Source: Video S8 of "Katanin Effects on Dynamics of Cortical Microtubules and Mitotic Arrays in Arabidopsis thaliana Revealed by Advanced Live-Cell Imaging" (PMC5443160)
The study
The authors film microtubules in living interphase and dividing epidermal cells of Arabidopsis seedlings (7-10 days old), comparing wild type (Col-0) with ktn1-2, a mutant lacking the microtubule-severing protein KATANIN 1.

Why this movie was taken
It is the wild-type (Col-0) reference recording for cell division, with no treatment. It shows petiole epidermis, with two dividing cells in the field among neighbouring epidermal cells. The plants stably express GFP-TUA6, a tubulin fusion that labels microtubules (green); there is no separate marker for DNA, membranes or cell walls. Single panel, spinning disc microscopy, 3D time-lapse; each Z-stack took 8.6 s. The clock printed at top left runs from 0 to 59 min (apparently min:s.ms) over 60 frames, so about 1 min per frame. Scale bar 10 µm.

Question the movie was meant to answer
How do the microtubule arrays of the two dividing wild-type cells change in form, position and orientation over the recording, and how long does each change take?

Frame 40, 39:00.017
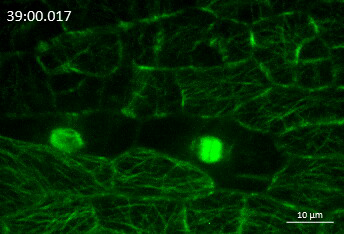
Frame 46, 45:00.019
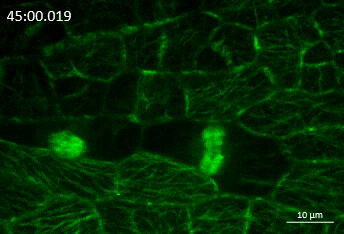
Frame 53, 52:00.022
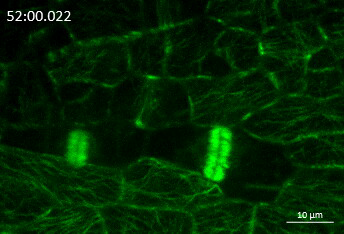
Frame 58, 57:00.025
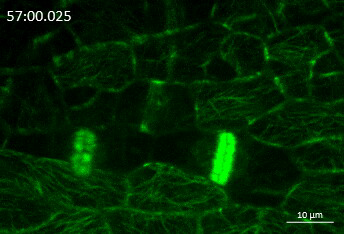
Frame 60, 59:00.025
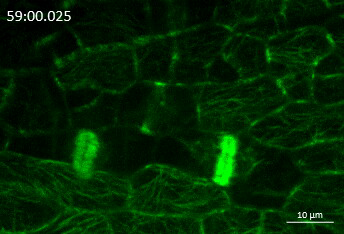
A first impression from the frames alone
An interphase neighbour forms a transient microtubule peak opposite the arriving phragmoplast edge. Seen: the tip of this neighbour is smoothly rounded up to about 43 min. From about 47 min a bright point, then an inverted-V of bundles, stands at the tip with its apex toward the lower phragmoplast edge. It is clear at 50-53 min, weaker at 55 min, and rounded again by 57-59 min. The timing overlaps the phragmoplast reaching that wall. Established: cortical microtubules respond to wall stress and geometry. Inference: plate attachment may pull on or stiffen the shared wall, and the neighbour's microtubules may report this across the wall. Ordinary bundle turnover at a sharp cell corner is the main alternative.

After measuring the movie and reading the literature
Neighbour cell's microtubule peak beneath an arriving phragmoplast
At one of two division contacts in this wild-type movie, microtubules in the cell next door briefly formed a bright inverted V under the arriving division machinery, but the wall did not visibly move and broadly similar figures formed elsewhere in the same cell, so chance rearrangement is the likeliest explanation, though the cause was not tested.

What could not be tested comes first: this is one event, at one of two contacts in this movie, with tubulin label alone and no perturbation. Cause is inferred.

An interphase cell lies under the central dividing wild-type cell, its rounded end below the place where the new wall will attach. As the phragmoplast nears, a bright spot with two microtubule legs appears at the neighbour's edge just below it. It is real. Brightness at the site rises from about 90 (frames 42-45) to 147 (frame 50) and falls to 58 by frame 60. A dark gap separates it from the phragmoplast, and it fades while the phragmoplast brightens, so it is not glow. The phragmoplast reaches its final length, about 11 µm, at frame 50. The overlap is genuine, although brightening begins at frame 46, with about 1.3 µm still to go.

One part of the first description fails. The neighbour's end does not visibly become pointed and round again: its measurable outline stays within about 2 pixels from frame 27 to 60, bar two readings next to the phragmoplast. The right leg is the old cell edge; the left leg is a bundle running off it. There is no sign that the plate pulled on the wall, though rows at the contact itself are hidden and stress without movement cannot be excluded.

Is the division the cause? The same neighbour made broadly similar figures without phragmoplast contact: a bundle branching from its upper flank at frames 36-42, beneath the spindle, and a fan converging on the flank at frames 58-60, about 12 µm away. The tip spot also brightened at frames 32-34. The left cell's late contact shows no chevron, but does show a brief brightening at frames 55-57. S9, a mutant, shows none; S6 is blurred and S4 loses the contact.

Evidence the other way: the brightening is uncommon. Only 2.6% of control windows reach its rise and 0.6% reach both measures, and the top controls I displayed were mitotic arrays or deep spots, not interphase chevrons. But the site was chosen because it looked striking. The apex could also lie partly on the dividing cell's side, where its preprophase band stood until frame 25.

The source-paper passages and figures examined (9 and 10) do not mention it. The nearest opened work shows neighbours' microtubules responding to ablation or pressure over hours; no report of this minute-scale focus was found. Inference: ordinary bundle turnover that coincided with plate arrival is the best reading, about 75%; a response across the wall about 10%. Several completed wild-type contacts with a membrane marker would settle it.

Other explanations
1. The neighbour responds to plate attachment across the wall by stress or stiffening (about 12%). For: place, timing, uncommon brightness, no interphase control chevron as bright among those displayed. Against: no visible wall displacement, brightening starts before the length plateau, decays within 10 min, seen at 1 of 2 contacts in S8 and not in S9. Stress without visible displacement is not excluded and was not tested.
2. Some of the signal belongs to the dividing cell, such as microtubules at its division-site cortex along the shared wall (about 10%). The preprophase band stood at the same edge until frame 25, and tubulin label alone cannot assign the apex or right leg to one side of the wall. Against: the left leg runs into the neighbour's cortex and joins its bundles.
3. Focus or depth change, bleed-through or display artefact (about 3%). Against: a clear dip separates focus from phragmoplast, the focus fades while the phragmoplast brightens, and it evolves smoothly over about 8 consecutive frames. A small depth change could still alter which bundles are seen.

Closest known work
Nearest opened: PMC3985187 (passages): pavement-cell microtubules align with tensile stress and respond around single-cell ablations. Same: neighbour's cortical microtubules reading a local mechanical change. Differs: scored 7 h after ablation, alignment rather than a focus, no cell division.
PMC3853881 (opened in passages): pressure on GFP-TUA6 leaves gives bundling continuous across neighbouring cells within 3 h. Same marker and epidermal tissue; differs in external pressure, time scale, no division.
PMC6981616 (opened in passages): the parent wall at the preprophase band is locally enriched in de-esterified pectin, and division planes of neighbours can be coordinated in a fern. Same: wall at the division site is special. Differs: fixed cells, no neighbour microtubule response to plate arrival.
PMC4171706, PMC11234383, PMC9614452 (listed, not opened): phragmoplast guidance or division-site proteins inside the dividing cell.
Left as new: only the timing and place of one minute-scale focus opposite one arriving phragmoplast. Eight searches returned no title or opening describing it; a check was a search for a known paper.

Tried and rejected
Tip pulled to a point: not seen, measurable outline fixed. Phragmoplast glow: rejected. Global-drift transient map: the tip's intensity rise (70) is below many other places, but the map is dominated by registration shear and wall junctions, so it was replaced by locally tracked windows. First locally tracked chevron control returned no output and is not used. The replacement measures brightness rise, not shape, and is contaminated by approaching mitotic arrays. At the left contact the peak ratio reaches 2.26 at frame 56, and 1.9-2.0 at frames 55 and 57; this is a brief brightening near arrival that could be read in favour of a response, but no chevron is visible there.

